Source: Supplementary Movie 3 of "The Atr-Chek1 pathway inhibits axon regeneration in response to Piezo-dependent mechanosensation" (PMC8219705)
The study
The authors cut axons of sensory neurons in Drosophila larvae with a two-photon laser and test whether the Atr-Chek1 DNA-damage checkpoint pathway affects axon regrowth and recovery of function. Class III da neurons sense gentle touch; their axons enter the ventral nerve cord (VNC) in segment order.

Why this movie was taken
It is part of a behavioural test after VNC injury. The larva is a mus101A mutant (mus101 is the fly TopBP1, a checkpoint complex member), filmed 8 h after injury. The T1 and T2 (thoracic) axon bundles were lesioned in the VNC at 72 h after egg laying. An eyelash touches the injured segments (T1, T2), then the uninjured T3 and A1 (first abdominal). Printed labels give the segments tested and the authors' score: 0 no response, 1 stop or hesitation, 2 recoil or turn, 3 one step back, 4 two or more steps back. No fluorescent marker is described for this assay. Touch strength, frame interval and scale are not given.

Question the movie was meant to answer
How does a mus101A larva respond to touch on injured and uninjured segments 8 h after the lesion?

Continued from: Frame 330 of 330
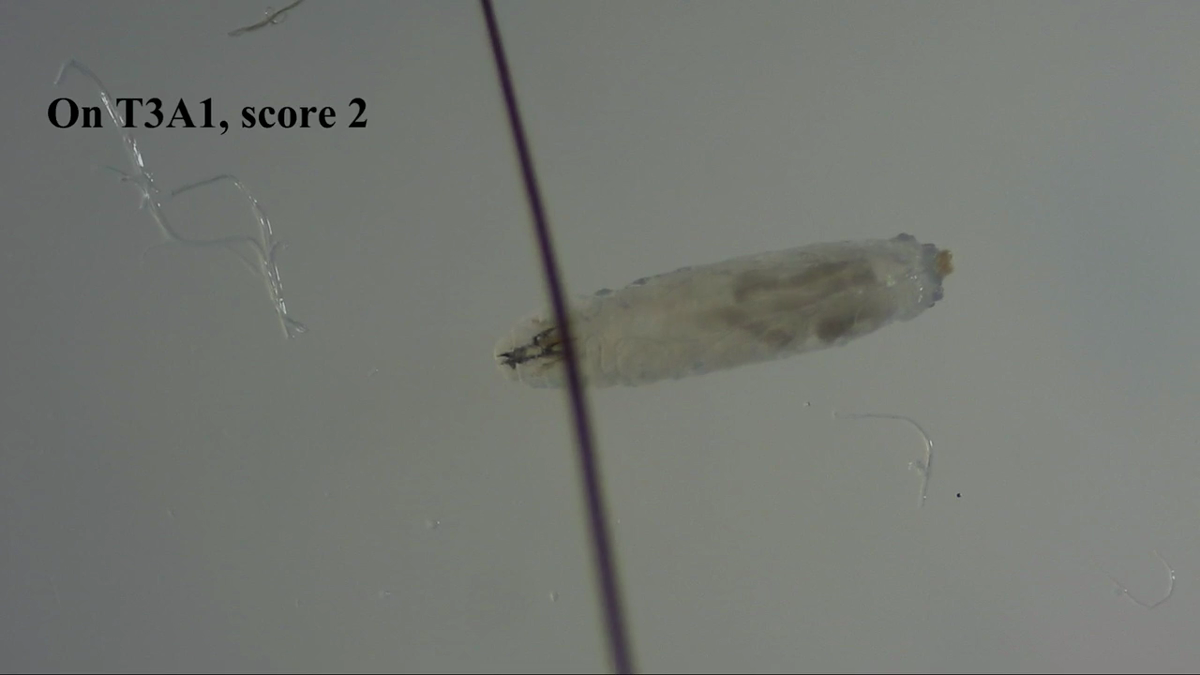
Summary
Class III da neurons sense gentle touch on the body wall and send axons into the VNC, where, in other work, circuits can halt crawling or drive withdrawal. Cutting the T1/T2 bundles should block that input while sparing T3/A1 and motor output. The larva was striding forward before touch (frames 1–60), so its motor system worked. It kept crawling beneath the eyelash at about T1/T2 (frames 80–114) without recoil, turn or backward step; contact was most plausible at frames 93–101, when the hair was level with the larva. The label changed to T3/A1 across a cut (by frame 152). Strides continued, with a lull near frames 168–182, while the hair lay over the posterior abdomen and then over the front (frames 152–257). From about frame 261 the sharply focused hair appeared to press near T3. The tail stopped advancing and slipped back, the head bent and the body rolled slightly. The head then snapped back as the hair lifted (frames 279–280). The tail returned by about a fifth of a body length in all, and the larva then stayed still to frame 330. Real durations are unknown because no frame interval is given.

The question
This movie answers the question partly. At 8 h, this mus101A larva did not visibly respond to touch near T1/T2, in agreement with score 0. Its tail stood still under the hair no longer than about twenty frames, close to the eighteen before touch, so added hesitation is unlikely. It recoiled when touched near T3 (frames 261–300), in agreement with score 2. The recoil shows that touch could still reach the motor circuits, which fits a loss limited to the lesioned input. Contact was unequal, however: only the T3 press raised glints on the cuticle, A1 was not clearly touched, and segment borders were inferred. The companion movie of a wild-type larva at 8 h carries the same T1/T2 score of 0 (3 on T3/A1), so the early deficit is not peculiar to the mutant. At 48 h the mutant example is labelled 2 on T1/T2 and the wild-type example 0. That points toward better recovery without mus101, but these are single examples, and this movie alone cannot show regrowth or recovery.

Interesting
First, the tail began to slip back (about frame 263) before the head snapped in (frames 279–280). The retreat nearly undid the last forward stride. Touch may abort a forward wave and let the rear re-extend, rather than launch a full head-to-tail backward wave. I am confident of the order and less so of the cause, since the hair may have pinned the thorax until it lifted. Imaging muscle calcium during force-controlled touch would test this.

Second, crawling did not resume after the recoil (about frame 303 to 330), although the hair was out of focus and probably off the body. Touch may leave forward circuits suppressed. The stillness is clear and its cause uncertain. Longer recordings, with class III neurons silenced, would separate suppression from an ordinary pause.

Third, forward striding continued while the hair crossed the posterior abdomen (frames 152–165), where axons should be intact. Contact may have been absent, or responsiveness may depend on segment, force or stride phase. I favour absent contact, with low confidence. Calibrated touches at several segments and stride phases in uninjured larvae would tell.

